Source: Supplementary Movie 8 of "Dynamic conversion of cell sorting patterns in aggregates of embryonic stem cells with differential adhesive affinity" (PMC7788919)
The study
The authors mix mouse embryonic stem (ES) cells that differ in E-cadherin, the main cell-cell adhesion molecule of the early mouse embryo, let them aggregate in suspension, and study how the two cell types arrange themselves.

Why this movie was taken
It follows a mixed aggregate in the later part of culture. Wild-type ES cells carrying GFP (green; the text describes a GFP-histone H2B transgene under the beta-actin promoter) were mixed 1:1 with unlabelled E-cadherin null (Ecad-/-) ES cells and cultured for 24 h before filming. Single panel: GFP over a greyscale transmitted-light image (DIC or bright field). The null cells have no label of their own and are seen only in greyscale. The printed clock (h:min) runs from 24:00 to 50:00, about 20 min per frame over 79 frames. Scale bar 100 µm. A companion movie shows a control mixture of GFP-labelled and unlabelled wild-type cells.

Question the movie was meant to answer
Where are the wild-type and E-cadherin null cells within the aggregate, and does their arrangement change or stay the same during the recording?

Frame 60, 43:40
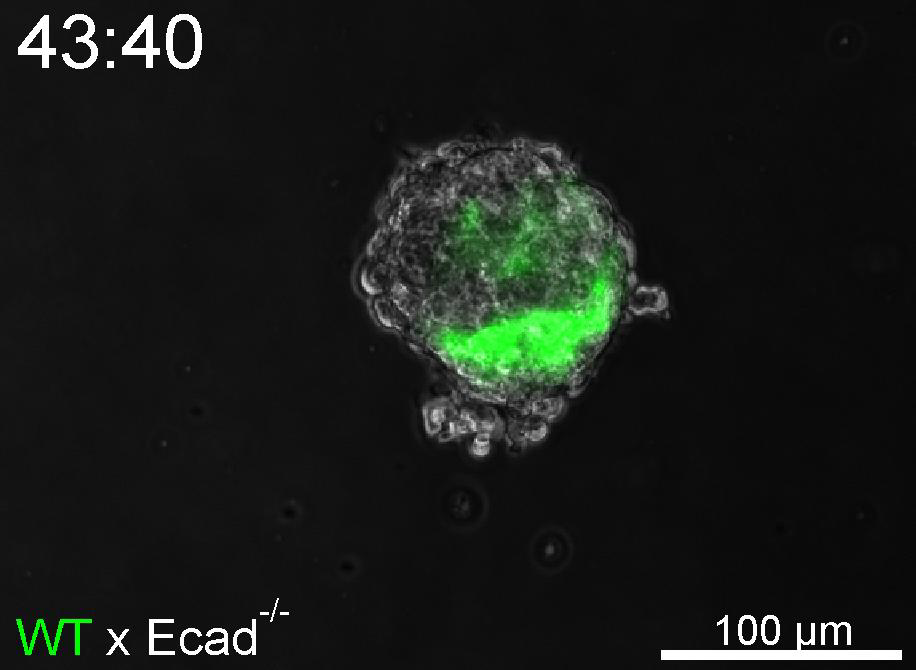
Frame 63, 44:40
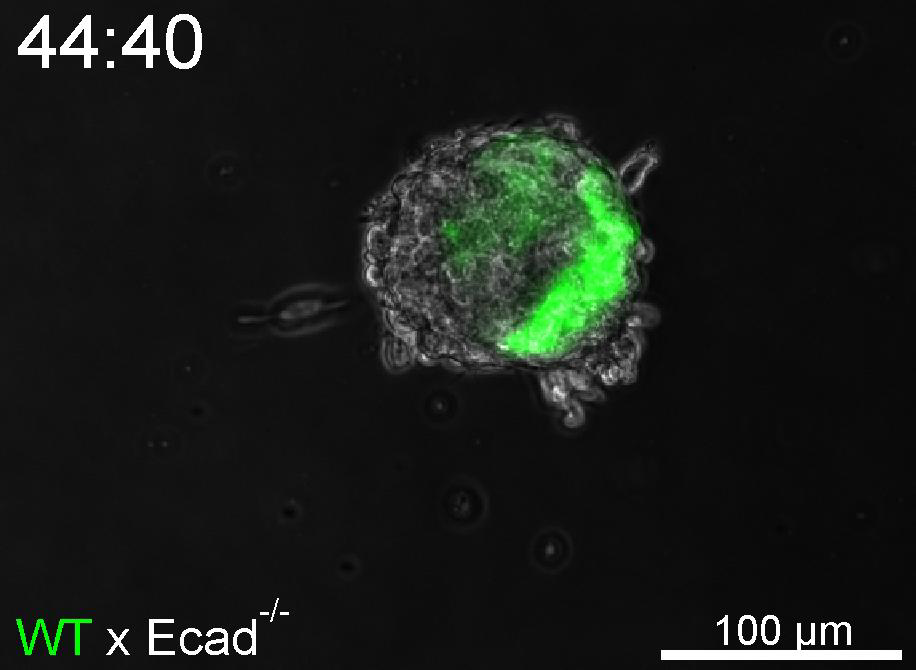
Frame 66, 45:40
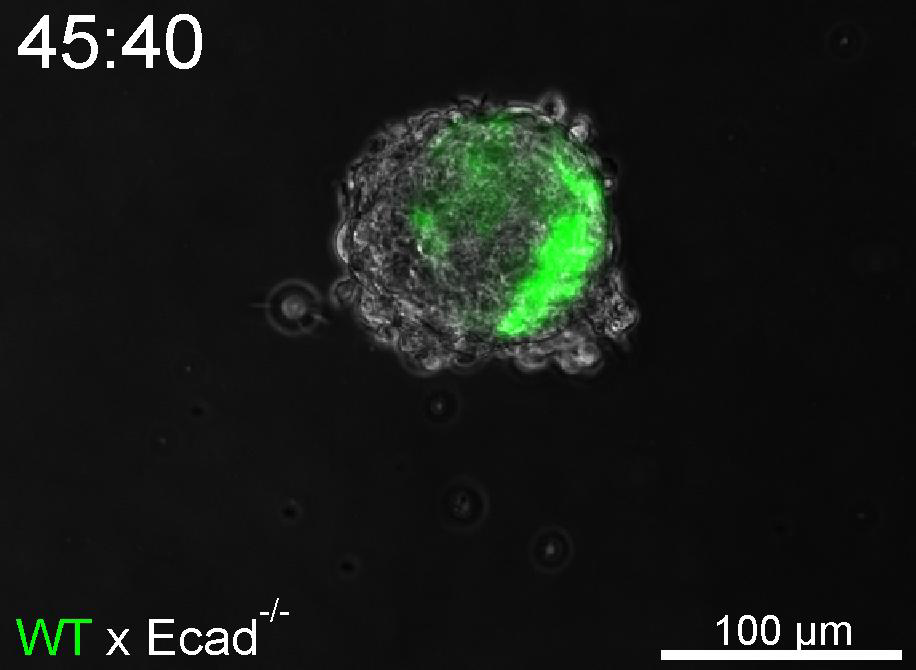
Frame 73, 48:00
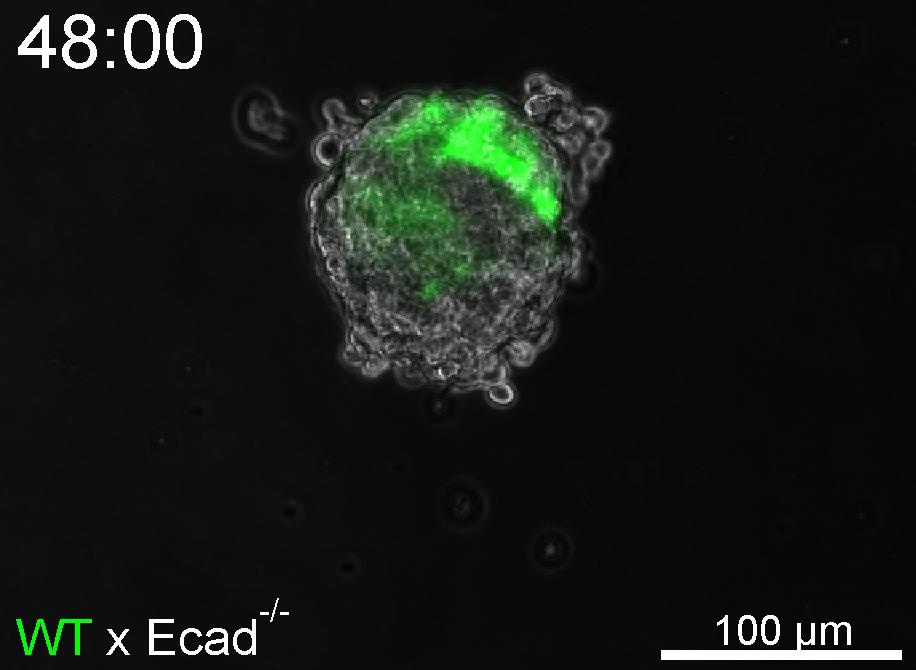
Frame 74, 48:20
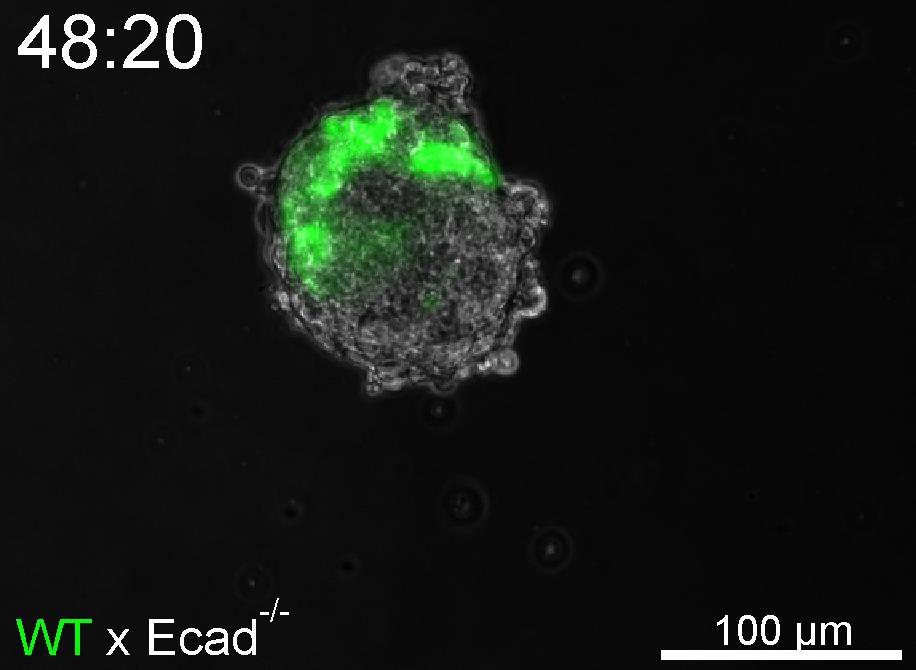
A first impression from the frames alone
Wild-type cells end as a peripheral cap partly wrapping a GFP-poor interior, not as an enclosed core. Seen: the bright GFP changes from a compact off-centre mass or band to a crescent (43:40) and then a long arc close to the surface (48:20-50:00), with dim GFP bordering a GFP-poor interior. Only loose unlabelled cells lie outside it. Known: simple differential adhesion predicts that the more adhesive cells sit inside and the null cells envelop them. Inference: sorting into like-with-like neighbours may be separate from choosing inside or outside. Once both populations are compact, surface polarity, differentiation or interfacial tension could let wild-type cells spread over null cells. Rolling and tilting explain the sudden changes of view, so the cap could also have been present earlier and seen from another side.

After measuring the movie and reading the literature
Stickier cells end up outside, as already reported
In this one mixed ball of stem cells, the stickier wild-type cells begin as an off-centre inner clump and end as a partial outer shell beside cells lacking the adhesion molecule E-cadherin, which is the main published finding of the paper the movie comes from.

Wild-type mouse ES cells adhere through E-cadherin, and simple differential adhesion predicts that they form the core of a mixed aggregate with E-cadherin null cells outside. The first reader saw them end instead as a cap near the surface, partly wrapping a GFP-poor interior. Whether cells moved or the aggregate merely turned needs 3D data registered for rotation, which this single-view movie cannot give.

Within that limit the pixels agree, for one aggregate. GFP in the deepest part falls from about four times the body mean at 24-28 h to 0.57 times at 48-50 h. The bright arc widens from about 42° to a mean of 164°. Total GFP is roughly steady from frame 35, so bleaching did not empty the centre. One wild-type mixture measured the same way stays centre-rich (lowest window mean 1.98).

Several measurements go the other way. The outer-half GFP fraction ends no higher than in the control, so only the emptied centre is specific. The crescent of frame 60 gives way to a mass at 61 and returns at 62 (enrichment 1.45, 2.24, 1.19), so the change at 43:40 is largely rolling; enrichment later returns to 1.2-1.4 in some frames, and the last two frames show GFP deeper again. The domain already nears the edge by about 33-37 h.

The paper's other movies help, with mixed counts. Of two late heterotypic movies opened, one repeats the result: the 48-h stack has a wild-type shell around unlabelled nuclei, with 73-92% of GFP in the outer half in 5 of 7 planes. The other keeps a compact green mass. The 24-h stack and both wild-type controls lack a shell, though one control plane reaches 66%.

All this is the headline of the source paper. Its abstract reports the reversal, its text describes this movie as forming a partial wild-type surface after about 40 h, Fig. 4a prints the crescent, and Fig. 3e plots the shift in 39 and 121 aggregates. It also examines the suggested causes: most 48-h aggregates have an actin cap without Dab2-positive cells, which argues against endoderm; ZO-1, aPKC and ezrin are not polarised; the actin cap marks E-cadherin-positive surface. Causality is untested, as the authors say, so polarity versus interfacial tension stays open. Earlier work from the same lab found the opposite arrangement for undifferentiated cells.

The observation is real and already published. What remains is a small, single-aggregate refinement of timing, and a note that some Fig. 4a panels appear mirrored and differently time-stamped.

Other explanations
1. View change only, the cap being present from 24 h: about 13% as the whole story. For: crescent/mass alternation and rim by about 33 h. Against: over frames 1-20 bright GFP starts on average 33 px from the edge with a 42° span; the one 24-h stack lacks a shell.
2. Interior of silenced or bleached WT cells: under 5%. Against: the line is stated as 99% GFP-positive; E-cadherin staining and GFP agree in the paper's sections (Fig. 2); the WT x WT control does not hollow. Not tested in this aggregate.
3. Primitive endoderm differentiation of the cap: about 5%. Against: most 48-h aggregates had a partial actin cap and no Dab2-positive cells (Fig. 6). No marker in this movie.
4. Interfacial or cortical tension without true apical polarity: about 30% as mechanism, overlapping with the actin cap. ZO-1, aPKC and ezrin were not polarised (Fig. 5a). This movie cannot separate these.
5. Growth plus wide-field projection: explains the rise in outer-half fraction, which the control matches, but not the emptied centre.

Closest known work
PMC7788919 (source; opened): same movie, same finding, with quantification and a proposed mechanism. Left as new: at most the earlier, one-sided contact with the surface.
PMC3925315 (Moore 2014, same lab; passages opened): same WT-GFP and null lines; undifferentiated WT sort to the core with null cells outside, and only differentiated WT go outside. Opposite final arrangement for undifferentiated cells.
PMC9481465 (Bao 2022; passages opened): cadherin code plus cortical tension in ES/TS/XEN assemblies; adhesion alone does not explain XEN enveloping. Similar principle, different cells.
PMC5537356 and PMC6364585 (not opened, search listing only): tension-based accounts of sorting.

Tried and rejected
Outer-half GFP fraction was rejected as evidence: the WT x WT control reaches the same value at similar size. Bleaching and saturation were rejected as cause of the hollow. A sudden rearrangement at 43:40 was rejected because the mass returns in the next frame. A check returned no output and was rerun as a check. Movie 6 plane 50 gave 60% with a smaller mask area than its neighbours, perhaps a segmentation fault near the adjoining aggregate (inference, not checked); it is counted as against. Not runnable: 3D registration, genotype of the unlabelled rim, polarity or endoderm markers.

